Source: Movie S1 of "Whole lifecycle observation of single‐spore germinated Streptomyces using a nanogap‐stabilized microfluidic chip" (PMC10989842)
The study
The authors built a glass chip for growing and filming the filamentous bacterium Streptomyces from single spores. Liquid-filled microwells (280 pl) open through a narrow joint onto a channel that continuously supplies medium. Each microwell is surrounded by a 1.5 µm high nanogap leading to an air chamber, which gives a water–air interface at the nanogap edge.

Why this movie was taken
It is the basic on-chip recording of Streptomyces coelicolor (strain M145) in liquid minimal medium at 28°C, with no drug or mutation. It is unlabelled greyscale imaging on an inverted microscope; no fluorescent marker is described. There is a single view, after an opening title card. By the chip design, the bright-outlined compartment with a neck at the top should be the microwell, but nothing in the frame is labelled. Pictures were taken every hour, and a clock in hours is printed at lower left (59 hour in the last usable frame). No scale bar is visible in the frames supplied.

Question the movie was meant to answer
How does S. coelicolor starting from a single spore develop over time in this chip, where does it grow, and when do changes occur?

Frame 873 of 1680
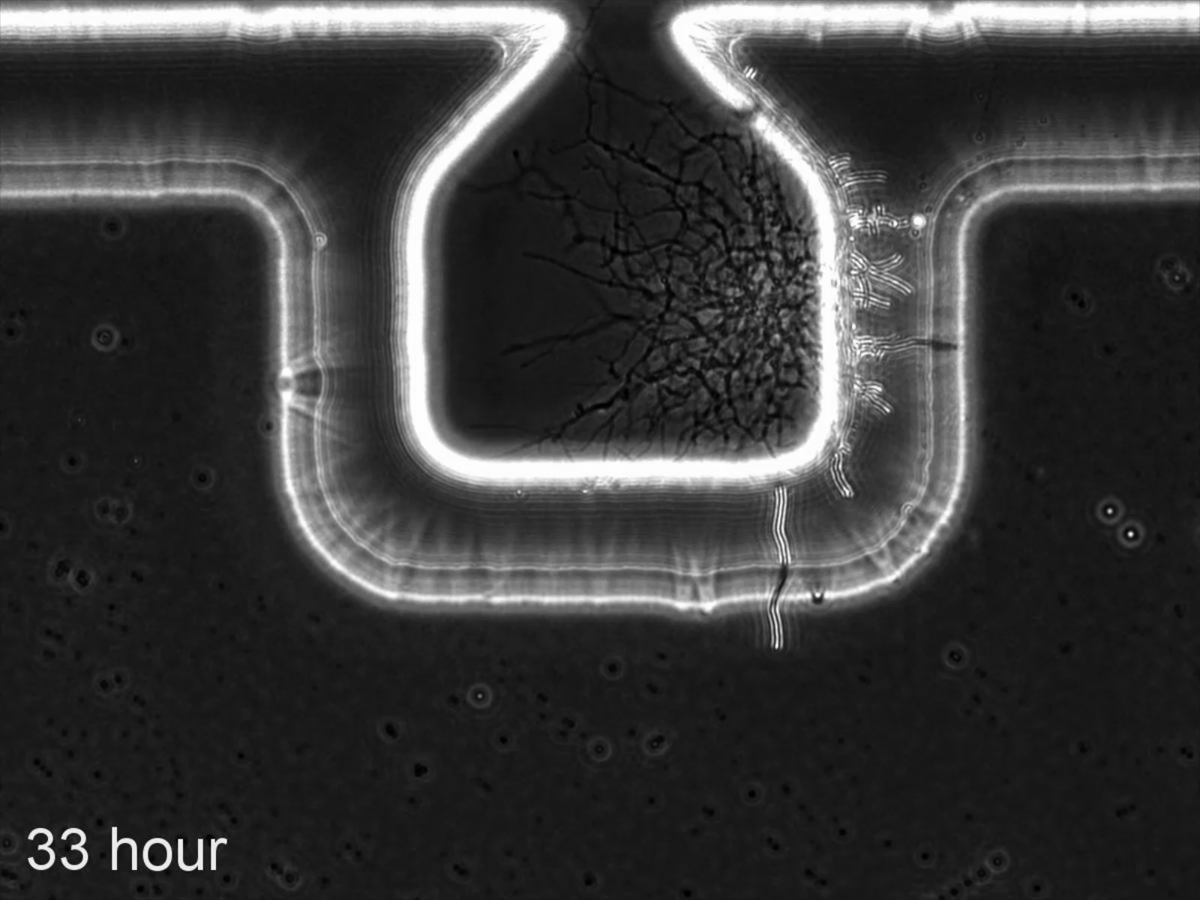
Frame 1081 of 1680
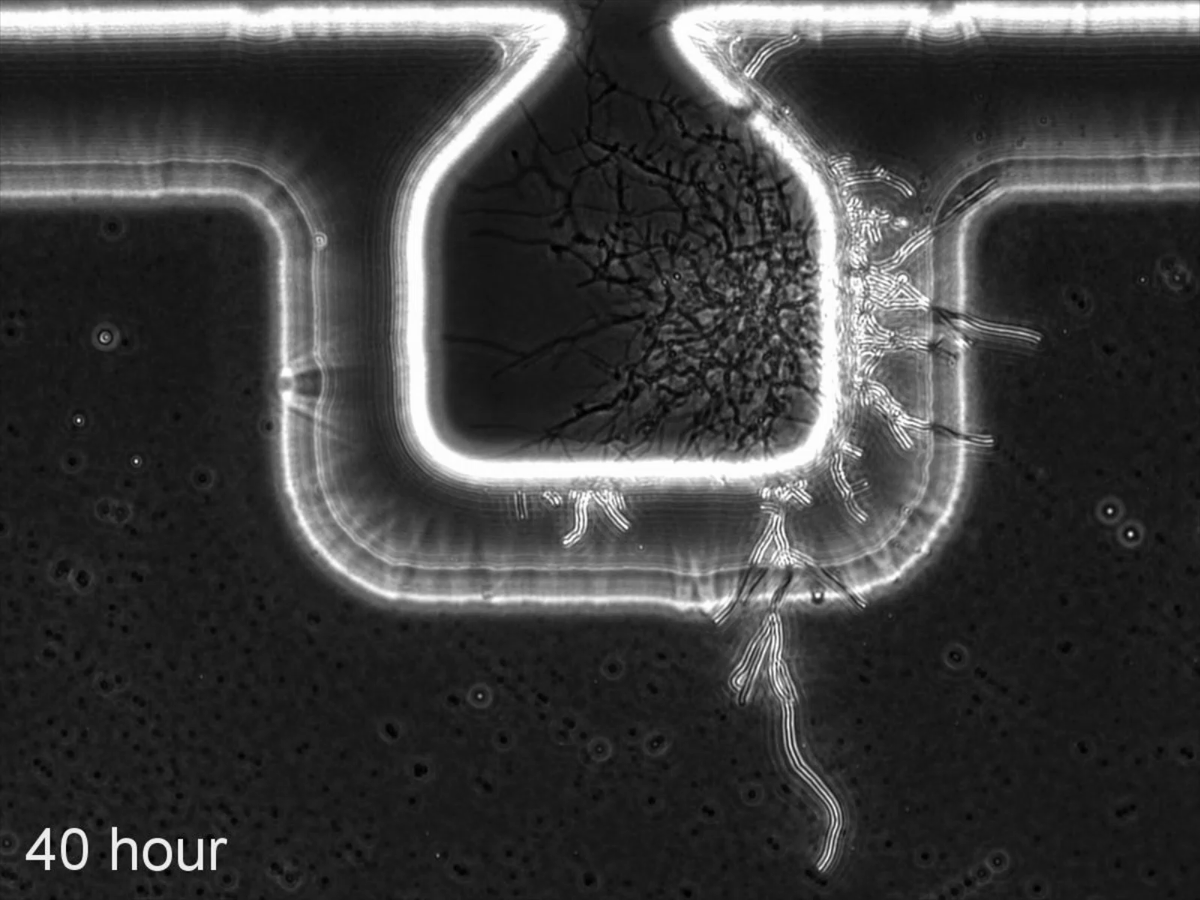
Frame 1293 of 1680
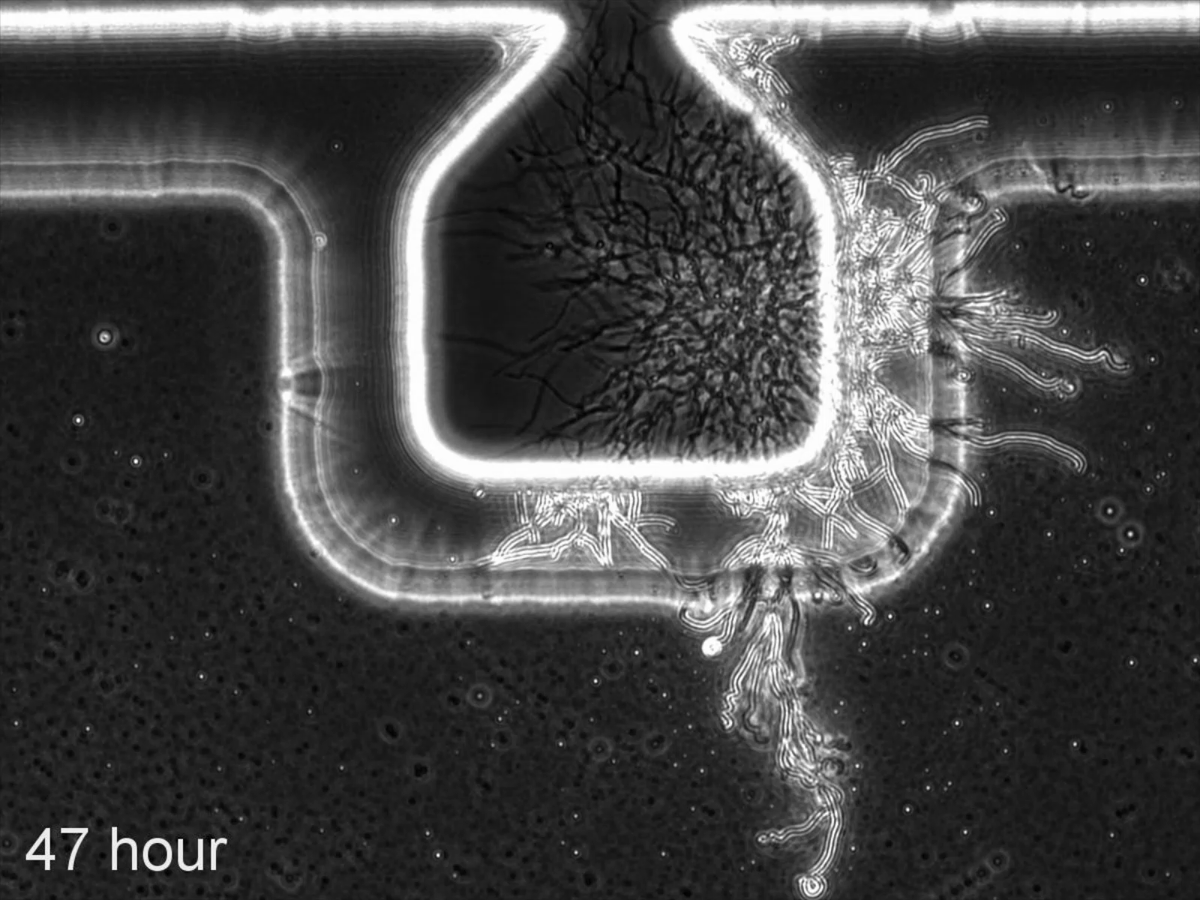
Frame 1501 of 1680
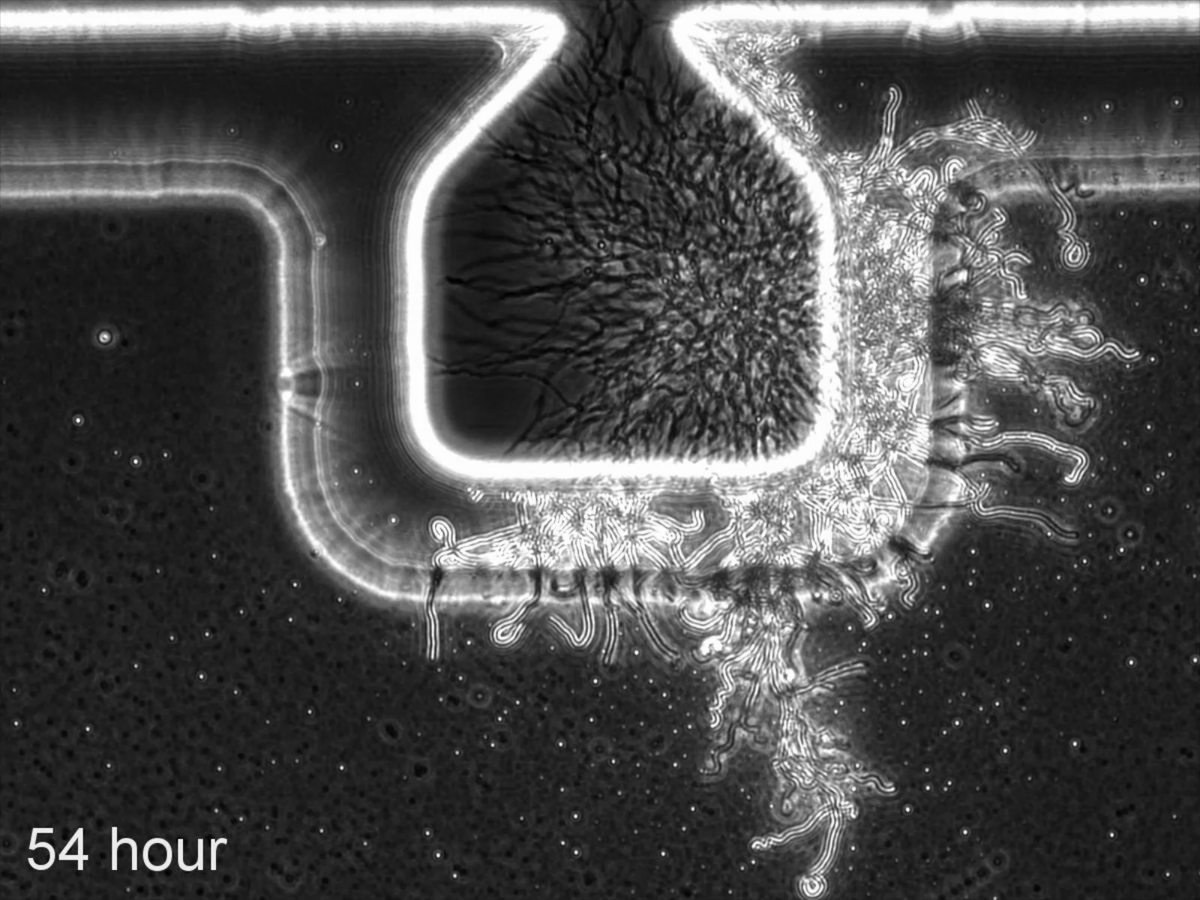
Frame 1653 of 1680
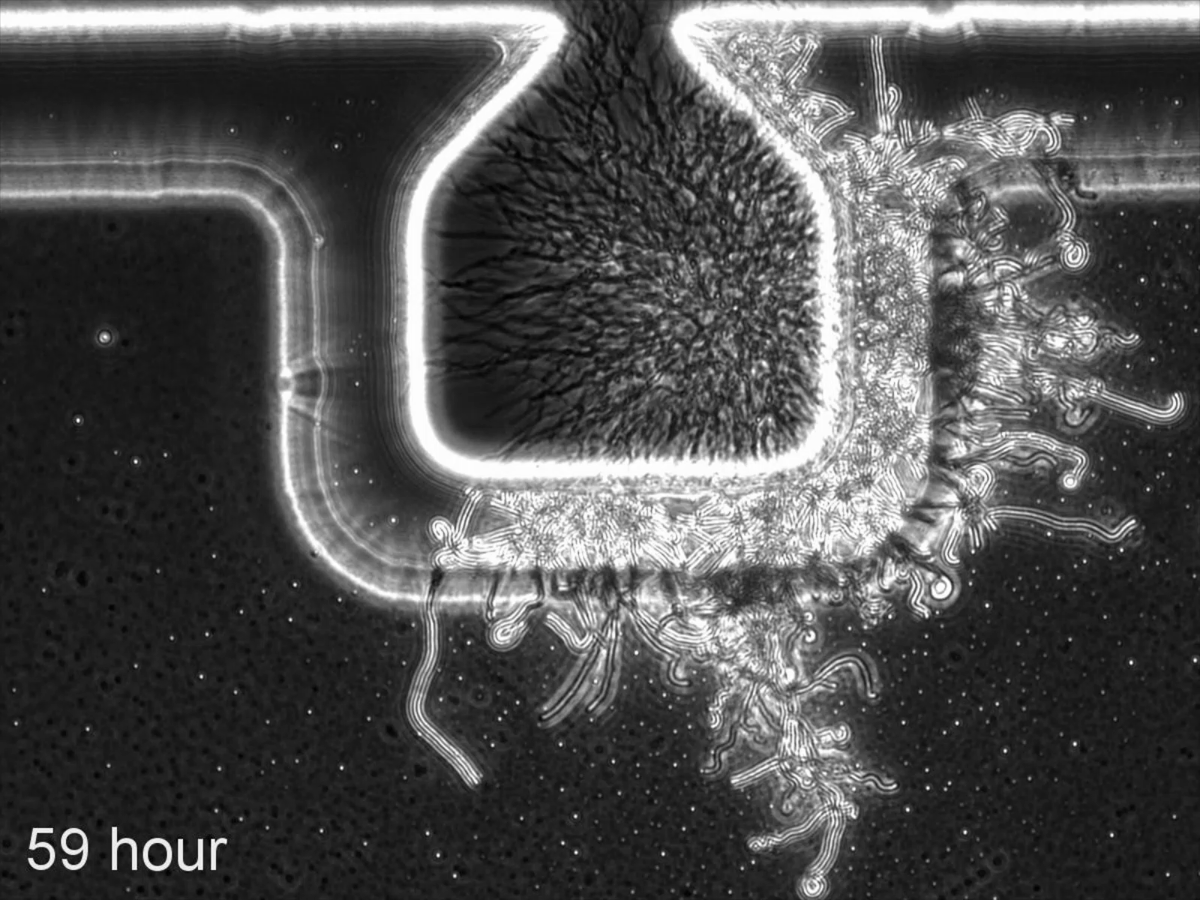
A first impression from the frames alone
Separate outer tips slow within about one to two hours of each other. Seen: the closed-end leader stops visibly advancing at about 42 h. The side-wall fan reaches nearly its final distance by about 43 h and hardly extends until about 52 h, although the two exited hours apart and lie at different distances from the well. Hyphae within the gap keep growing and branching meanwhile, and new tips leave from about 49 h. Inference: near-simultaneous slowing suggests a shared cause in the chamber, such as humidity, or a colony-wide change in supply or signalling, rather than independent tip failure. The leader's end lies almost at the field edge, so its halt is weaker evidence than the side-wall halt.

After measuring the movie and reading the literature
Aerial threads stop one by one, not together
The leading air-grown threads of this one colony do stop within about three hours of each other, but younger threads beside them keep growing and stop later, and none of the 13 threads followed stopped in its first three hours, which fits separate limited growing times better than one signal to the whole colony.

The first reader saw the foremost aerial threads of a Streptomyces coelicolor colony stop at nearly the same hour and suspected a shared cause. What cannot be tested comes first: humidity, flow and septation were not recorded, and this is one colony. The halts are real; the shared cause is not supported.

The movie carries one new picture per hour and is steady in this window. The leader beyond the closed end advanced 26-40 px per hour until 41 h, then closed a coil inside the field by 42 h. The oldest side-wall thread slowed while curling over 42-45 h, and its lower neighbour fell from 27 to 3 px per hour at 43-44 h. So 3 of 13 tracked threads slow within about two hours.

The others do not join them. Four more early threads slowed at 40.5, 44.5, 46.5 and 47.5 h, four late ones at 52.5-57.5 h, and two were still growing at the end. At 44-46 h the young threads moved a median 23 px per hour and the older ones 2. The fan looked static because newcomers filled in behind a stopped front.

Counting hours at risk, no thread stopped in its first three hours (0 of 39 tip-hours), against 11 stops in the next 32. Age predicts stopping better than clock time, and it is the older of the growing threads that stop (P 0.002). Independent lifetimes would bring three of four early threads to a stop within two hours about half the time. In S. venezuelae, sporogenic hyphae are known to extend for about five hours and cease growth as division rings form (PMC4852455). The source paper reports curls and spirals at aerial tips; about 8 of my 11 stopping threads bend or coil. That they stop to sporulate is inference.

Results against this reading: the leader grew for nearly ten hours and one late thread was still running at seven. Among the seven early threads alone, age and clock fit almost equally, and with the leader included clock explains speed slightly better. Threads were chosen by visibility, which hides short-lived ones. Bright dots, perhaps condensation, begin at 40-41 h, so a trigger acting only on mature threads survives as a minor possibility. Movie S2 shows its longest thread nearly stopping while neighbours extend, by eye only. Figure S1 could not be opened.

The ordinary reading is best: separate threads with limited growing times, whose first cohort finished close together.

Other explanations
1. Chamber-wide change (humidity, temperature) at 41-44 h: about 10%. For: small bright dots, possibly condensation, begin at about 40-41 h (left empty area 0 at 39 h, 11 at 42 h, 18 at 45 h) and background rises. Against: D and E first run at 18-23 px/h among the dots, and later tips at 17-33 px/h.
2. Colony-wide loss of supply, or a signal read only by mature tips: about 12%. Against: new aerial area continues and the leader makes a lateral. The mature-tips-only form is not separable from age within the seven early tips.
3. Fixed length or distance: about 5%. Against: stopped tips range from coils about 40 px beyond the closed-end wall to a leader about 280 px beyond it.
4. Contact with a plate or droplet, or tip leaving focus: about 8%. Some tips change contrast and coil; depth is not recorded, so not excluded for single tips.
5. Leader left the field, or repeated frames: excluded.

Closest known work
Nearest, PMC4852455 (opened at selected passages): S. venezuelae sporogenic hyphae extend at near-constant rate for about 5 h, slow slightly, then stop with Z-ring formation and ParA accumulation. Same: limited extension time per hypha, of similar length. Differs: other species and set-up, fluorescent markers, many more hyphae.
PMC3718342 (opened at passages): S. coelicolor prespore chains are septated aerial hyphae that have stopped growing, wild-type mean 44 um, and ParA polymers may inhibit further growth. Same species, no tip timing in the passages read.
PMC10989842 (source, opened): curls, spirals, and a stop after 60 h.
Left as new: only hourly stop times for 11 S. coelicolor tips on this chip. Searches returned no report of synchronous humidity-driven or colony-wide arrest, by title and opening only.

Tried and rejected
Drift and repeated frames: the only shift, about 2 px at 26 h, precedes the window. Leader leaving the field: rejected, coil seen closing. Dots as a humidity cue: timing fits, but young tips grow among them. Growth area: sees visible tips, near zero in the empty control, but counts rearrangement. Speed explained by age or clock bins: inconclusive with the leader in, so replaced by a stop-risk model that handles unfinished tips. Branch F may switch identity after 43 h.

